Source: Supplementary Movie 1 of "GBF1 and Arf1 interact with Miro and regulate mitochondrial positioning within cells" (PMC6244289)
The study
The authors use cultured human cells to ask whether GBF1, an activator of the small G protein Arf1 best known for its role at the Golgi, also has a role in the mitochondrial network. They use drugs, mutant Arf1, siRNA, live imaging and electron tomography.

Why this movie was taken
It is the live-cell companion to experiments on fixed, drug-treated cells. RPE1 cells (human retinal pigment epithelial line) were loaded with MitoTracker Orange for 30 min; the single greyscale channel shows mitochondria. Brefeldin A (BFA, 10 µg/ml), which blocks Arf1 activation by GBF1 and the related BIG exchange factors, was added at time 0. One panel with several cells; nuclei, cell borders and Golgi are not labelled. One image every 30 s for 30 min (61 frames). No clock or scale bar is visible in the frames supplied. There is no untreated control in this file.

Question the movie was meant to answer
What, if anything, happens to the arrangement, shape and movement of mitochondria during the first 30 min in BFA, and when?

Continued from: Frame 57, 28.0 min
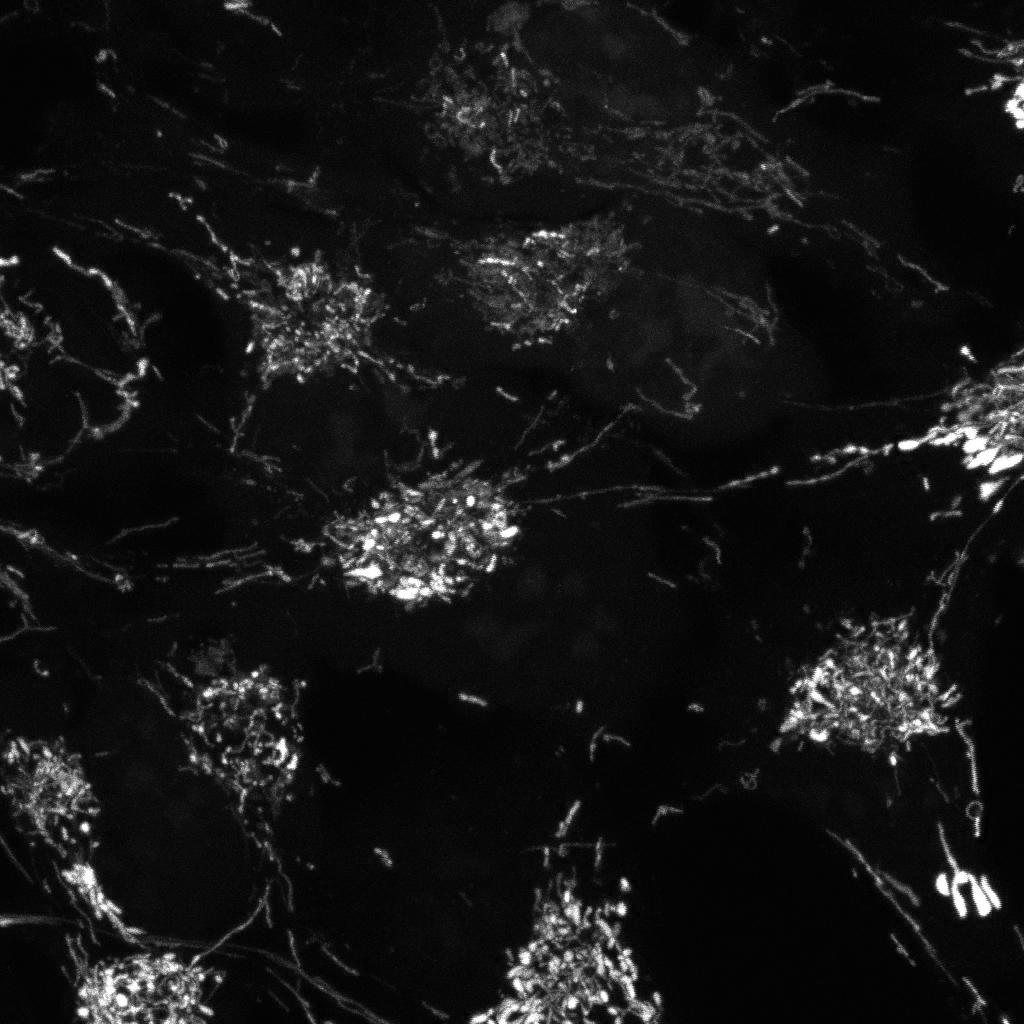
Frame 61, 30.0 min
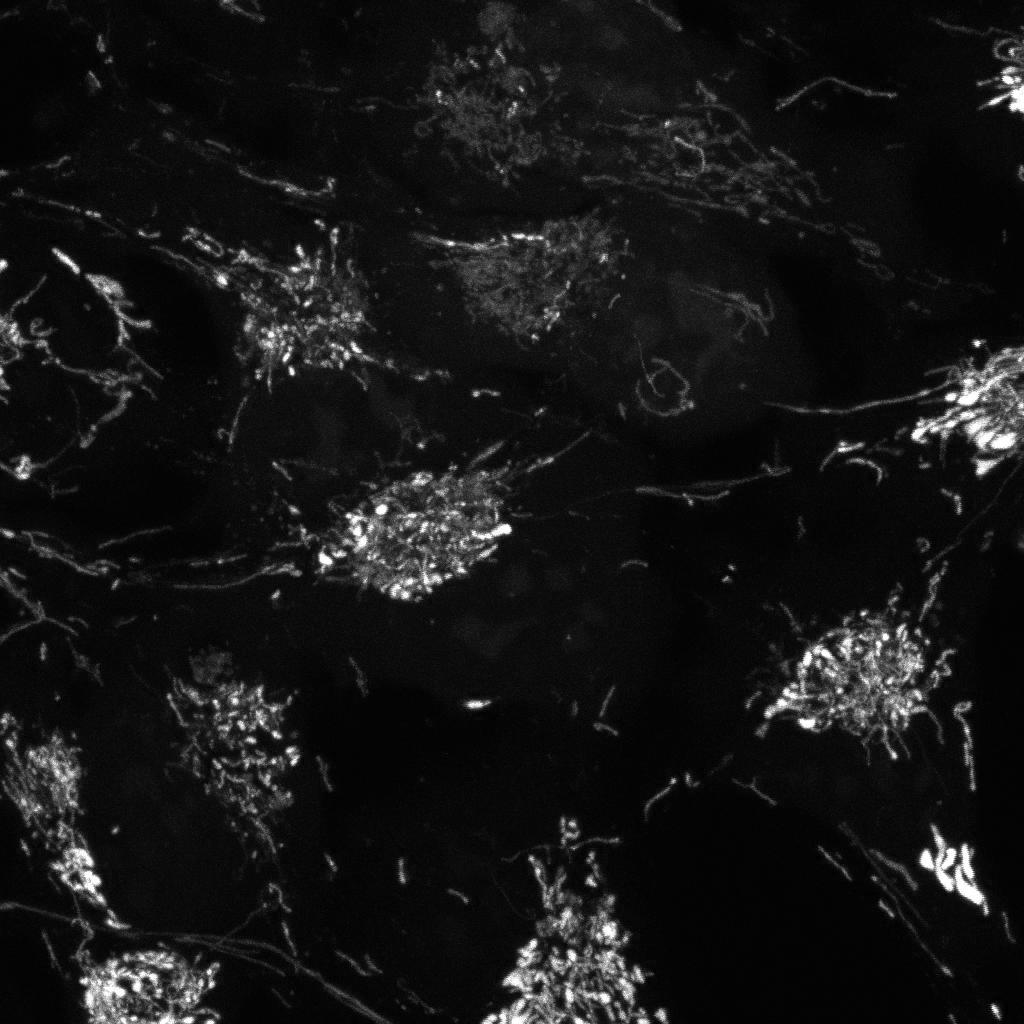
After 30 min in BFA the mitochondria still divide, move and re-extend. The long bundle between the far-right and swollen-mass cells breaks up from about 29 min: its outer tubules stay in place while its inner part becomes short, hooked pieces, more like fission and recoil than wholesale retraction. The lower-right mass's upward link thins to a faint line, but the mass sends short tubules from its underside. Its lower tubule loses the end ring by 29 min and shortens.

The central cell extends strands up and leftward. Other strands return by brightening in place: the far-right cell's leftward strand, faint at 28 min, is bright again from 28.5 min, and the upper-middle cell regains a bright leftward strand while its mass stays dim, so local potential may explain these.

Over the movie, then, three of the networks thinned out around their margins from about 8-12 min onward, unevenly and partly reversibly, without general collapse or transport arrest. In the central and upper-middle cells gathering is harder to separate from fading. Cells also moved as a whole, the swollen mass travelling together with its nucleus. BFA and light stress remain unseparated, and GBF1 cannot be singled out.

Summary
Mitochondria in these RPE1 cells form tubules whose position reflects the balance of outward and inward transport, probably on microtubules, and whose length reflects fission and fusion. At 0 min dense masses beside the nuclei sent long tubules outward, and two masses already held thick, rounded mitochondria. There was no general collapse by 4 min. Mostly from about 8-12 min onward the margins of several networks thinned: after allowing for fading, mitochondria surrounding the swollen, lower-left and lower-right masses fell by roughly half by 22-24 min. In the central and upper-middle cells such loss cannot be separated from fading. Outer tubules broke, shortened or vanished, probably through retraction and fission. Extension nevertheless continued, as with the lower-right cell's long tubule at 8-11 min, the central cell's upward tubule at 15-16 min and the upper-middle cell's leftward tubules at 24 min, so long-range transport was not blocked.

MitoTracker also faded and recovered patchily, from about 1 min in the upper-right cell and 5.5 min in the central cell. The upper-middle mass dimmed for good from about 17 min. Haze in the upper-right cell rose as its mitochondria dimmed and fell as they refilled, so dye was moving between mitochondria and cytoplasm. Membrane potential was therefore probably unstable, and several tubules that seemed to retract or regrow had only faded and refilled in place.

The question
The movie answers this partly. Mitochondria become more clustered in several cells, as comparing 0 and 8 min with 16 and 24 min shows. Peripheral tubules become fewer and often more broken, but long tubules remain at 30 min, and the swollen-mass cell's leftward tracks, in short pieces at 24 min, carry long tubules again by 28 min. Swelling predates the drug response and does not steadily worsen. Movement does not slow measurably; net direction of travel was not measured. Timing after BFA fits loss of active Arf1, but is not specific. In the paper's companion vehicle recording, one segmented cell also dims and draws in its outer strands, its mitochondrial spread falling by about a quarter; in the companion recording with the GBF1 inhibitor golgicide A, spread falls by about half. With one cell each, this hints that GBF1 inhibition adds to a background effect of imaging, without showing it for BFA. BFA also inhibits the BIGs, so GBF1 cannot be singled out.

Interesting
First, connected stretches fade and recover together, whereas the upper-right and upper-middle networks end dim amid cytoplasmic haze, the upper-right one with small ring-shaped mitochondria. Connected mitochondria may share a potential that eventually fails. Light alone can trigger such flickers in dye-loaded myotubes (PMC4244163). Confidence in dye release is good, its cause open. Test with TMRM plus a potential-independent matrix protein, varying light dose with and without BFA.

Second, some mitochondria stay thick and bright beside cells with slender tubules, notably the swollen mass and a small group below the lower-right mass at 24-30 min. Individual cells or regions may differ in stress or fission capacity. The difference is clear, its cause uncertain. Test by imaging before drug, then electron microscopy and Drp1 labelling.

Third, whole cells shift relative to one another. Faint dye outlines nuclei and cell bodies: the swollen mass and its nucleus travel together while the lower-left mass moves away from them, and a dark gap appears beside these cells by about 16 min. Cell migration or retraction could thus stretch and break bridging tubules, mimicking inward transport. The separation is visible, its cause a guess. Test by labelling plasma membrane, nucleus and centrosome.

